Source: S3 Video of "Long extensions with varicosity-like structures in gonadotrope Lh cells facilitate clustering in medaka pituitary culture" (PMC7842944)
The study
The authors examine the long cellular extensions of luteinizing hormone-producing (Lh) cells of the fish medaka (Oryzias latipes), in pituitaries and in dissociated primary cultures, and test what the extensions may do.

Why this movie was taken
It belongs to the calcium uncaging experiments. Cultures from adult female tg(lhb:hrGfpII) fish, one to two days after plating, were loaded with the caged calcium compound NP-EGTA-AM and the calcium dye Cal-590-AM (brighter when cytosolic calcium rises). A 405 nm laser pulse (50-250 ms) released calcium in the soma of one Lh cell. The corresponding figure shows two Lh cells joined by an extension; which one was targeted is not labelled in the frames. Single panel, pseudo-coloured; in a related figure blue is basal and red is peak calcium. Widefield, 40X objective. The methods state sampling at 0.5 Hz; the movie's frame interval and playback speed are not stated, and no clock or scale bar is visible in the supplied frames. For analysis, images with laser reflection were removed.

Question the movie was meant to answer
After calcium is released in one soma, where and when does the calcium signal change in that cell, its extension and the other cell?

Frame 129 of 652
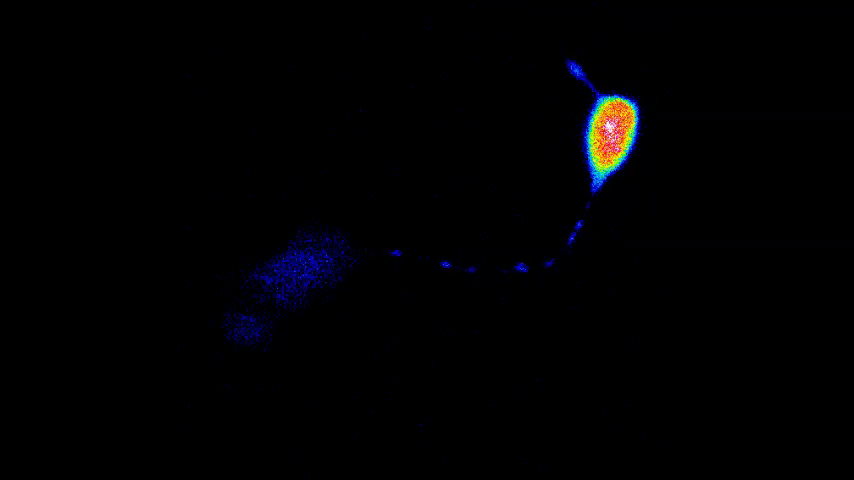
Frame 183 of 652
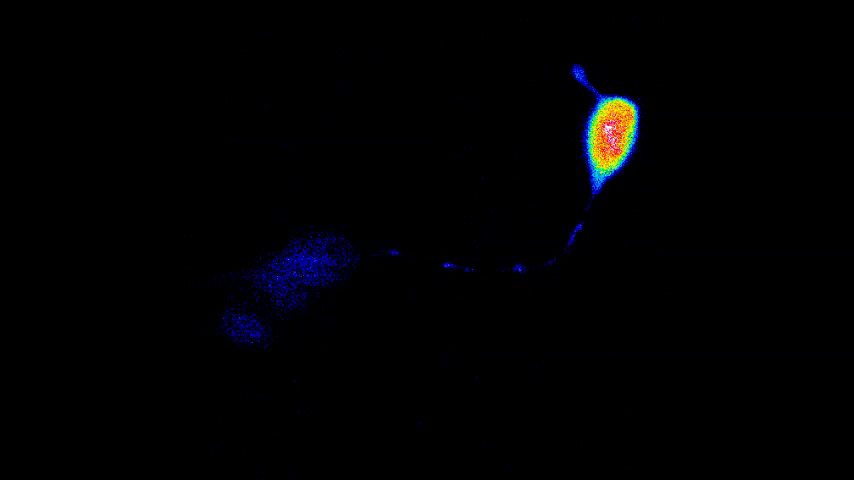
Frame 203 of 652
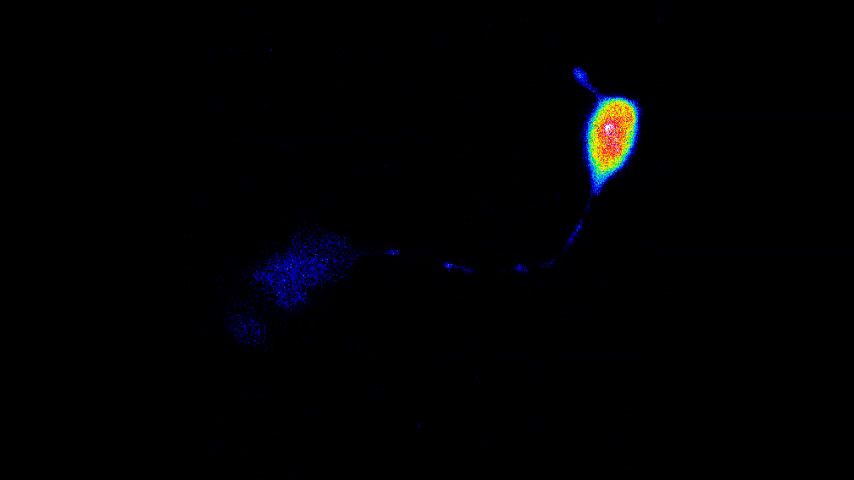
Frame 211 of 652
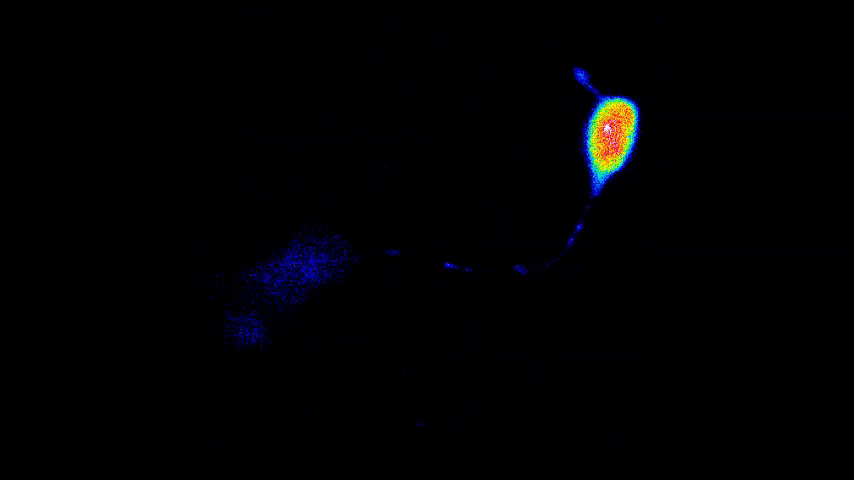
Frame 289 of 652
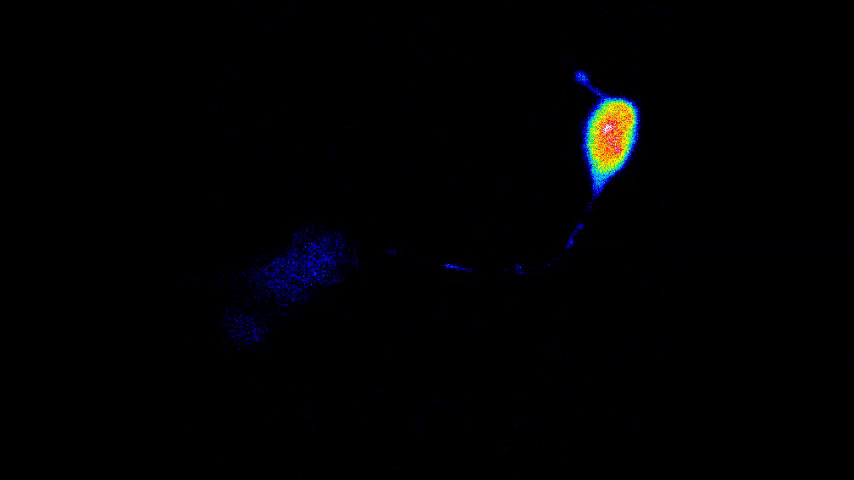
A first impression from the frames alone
The partner shows a small rise confined to its contact end. Frames and earlier measurement: the partner's near end averages about 20% above its pre-pulse level over 139-183, fades with distance inward and eases by about 289, while the rest of the cell does not rise. Established: fish gonadotropes can be coupled by gap junctions, so transfer is possible. Inference: the partner may buffer a weak calcium leak so that it stays local. A local rise without cell-wide firing would imply a graded or subthreshold form of communication. An extension ending spread over the partner would look the same.

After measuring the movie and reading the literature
Partner-end calcium glow: transfer or overlying extension tip
In one filmed pair of fish pituitary cells, the end of the untargeted cell where a long extension arrives brightened for a while after calcium was released in the other cell, but the film cannot tell calcium entering that cell from the extension's own tip lying over it.

The question is whether calcium released in one Lh cell reaches the cell touched by its extension. The authors say no, in 20 of 20 extension pairs. The first reader saw a faint brightening at the partner's near end.

No available test decides its cause, and the one I first trusted failed its control. What follows concerns one pair and one pulse.

The brightening is real. A patch just inside the partner, in line with the extension, gained 42% in frames 131-183 (t=9.3), while the far partner cell only bleached. It survives correction for a 0.6-pixel drift. It half-rises about 50 frames after the pulse and about 9 frames after the last swelling, and has half decayed by frame 247. Laser scatter would be immediate, and an off-cell pulse in S1 Fig gave a flat trace. The gain fades to zero about 60 pixels inward; against bleaching, a weak rise covers most of the right-hand partner cell.

I lean towards the extension's own ending lying over the partner, at 52%. The lit shaft runs straight into the patch, and the patch's light gain is about that of one swelling. In Fig 7A the extension fades from focus before the partner, and Fig 6 shows extensions running over cells and fan-like endings. That this one does so is inference.

True partner calcium stays at 36%. The signal widens from 6 to 33 pixels, like a plume, and ends near the border with the next cell. The gain looked like light added on top, not scaled from the partner's dye. But the source cell, whose calcium certainly rose, also did not scale: its dim regions gained most (correlation -0.64 to -0.79 in its core). The colour inversion there is rough, but the better-fitted S4 cells fell short of scaling too. So the added-light signature does not exclude partner calcium, and a patch on a dim zone fits it. Against it, the interior of the one other filmed partner, in S4, stayed flat beside a strongly lit bridge, though a thin edge band brightened.

The paper plots a trace of this without comment: its yellow partner trace reaches about 1.05 near 50 s, and my whole-cell average gives 1.04 at about 45 s. Averaging hides the local gain. Calcium transfer along thin links is known in retinal pigment cells and neuron-astrocyte pairs, and fish LH cells are dye-coupled where they abut. What is left as new is where the bump sits in one pair.

Deciding test: label the source membrane, section optically through the contact, and repeat with a gap-junction blocker and sham pulses.

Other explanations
A) Real calcium rise in the partner (junction leak, open continuity or local secretion): about 36%. FOR: signal widens into a plume, decays smoothly over 50 px and ends near the border between the two partner cells; the maximum sits on a dim zone, as true rises do in the source cell, where gain filled the dim regions; the delay fits arrival at the terminal. AGAINST: S4 interior flat (0 of 1); authors report 0 of 20 extensions and 0 of 13 bridges, though by traces that would dilute a local rise; gap junctions were not tested.
B) Noise, bleaching, drift or codec: about 4%. AGAINST: t=9.3, spatial clustering, survives registration.
C) Laser scatter or glow from the source: about 2%. AGAINST: the source jumps at frame 83, the patch waits about 50 frames; the off-cell pulse in S1 Fig is flat.
D) Spontaneous partner activity: about 6%. AGAINST: timing and site. One trial cannot exclude it.

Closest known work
Nearest: PMC7842944 (source, opened): same event, plotted as a small partner bump and reported as no transfer. Left as new: only the place and gradient of that bump in 1 pair.
PMC3310865 (opened): retinal pigment cells; calcium passes along a nanotube and raises calcium in the second cell; Cx43 at one end of 44% of tubes. Same: delayed signal along a thin link. Differs: clear recipient response, other cell type.
PMC3469499 (opened): neuron-astrocyte nanotubes, Cx43 at the contact in 7 of 20, coupling in about 35%. Differs: depolarisation and transient calcium signals.
PMC4815020 (opened): tilapia/zebrafish LH cells; 9 of 11 injected cells dye-coupled, blocker reduces LH release; close contacts, not long extensions.
PMC5709493 (abstract only): gap junctions at nanotube ends in HIV infection.
Searches returned no graded contact-end rise in a gonadotrope; the medaka uncaging paper (ref 17) was not found there, so this absence is weak.

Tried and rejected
Additive-versus-scaling test: favoured overlay, then failed its positive control; withdrawn as evidence. Within the simulations, residual maps were mixed too (scaling fitted better for two of four shapes). Drift: rejected. Bleaching: wrong sign. Laser scatter: rejected. Onset within the patch: near and deep parts overlap (132 and 130, wide intervals), uninformative. Shaft brightness: black clipping hides its baseline. S4 edge line as proof of overlay: left open. Cannot be run from these files: source membrane label, focal sections, gap-junction blocker, tracer, sham pulse at this pair.

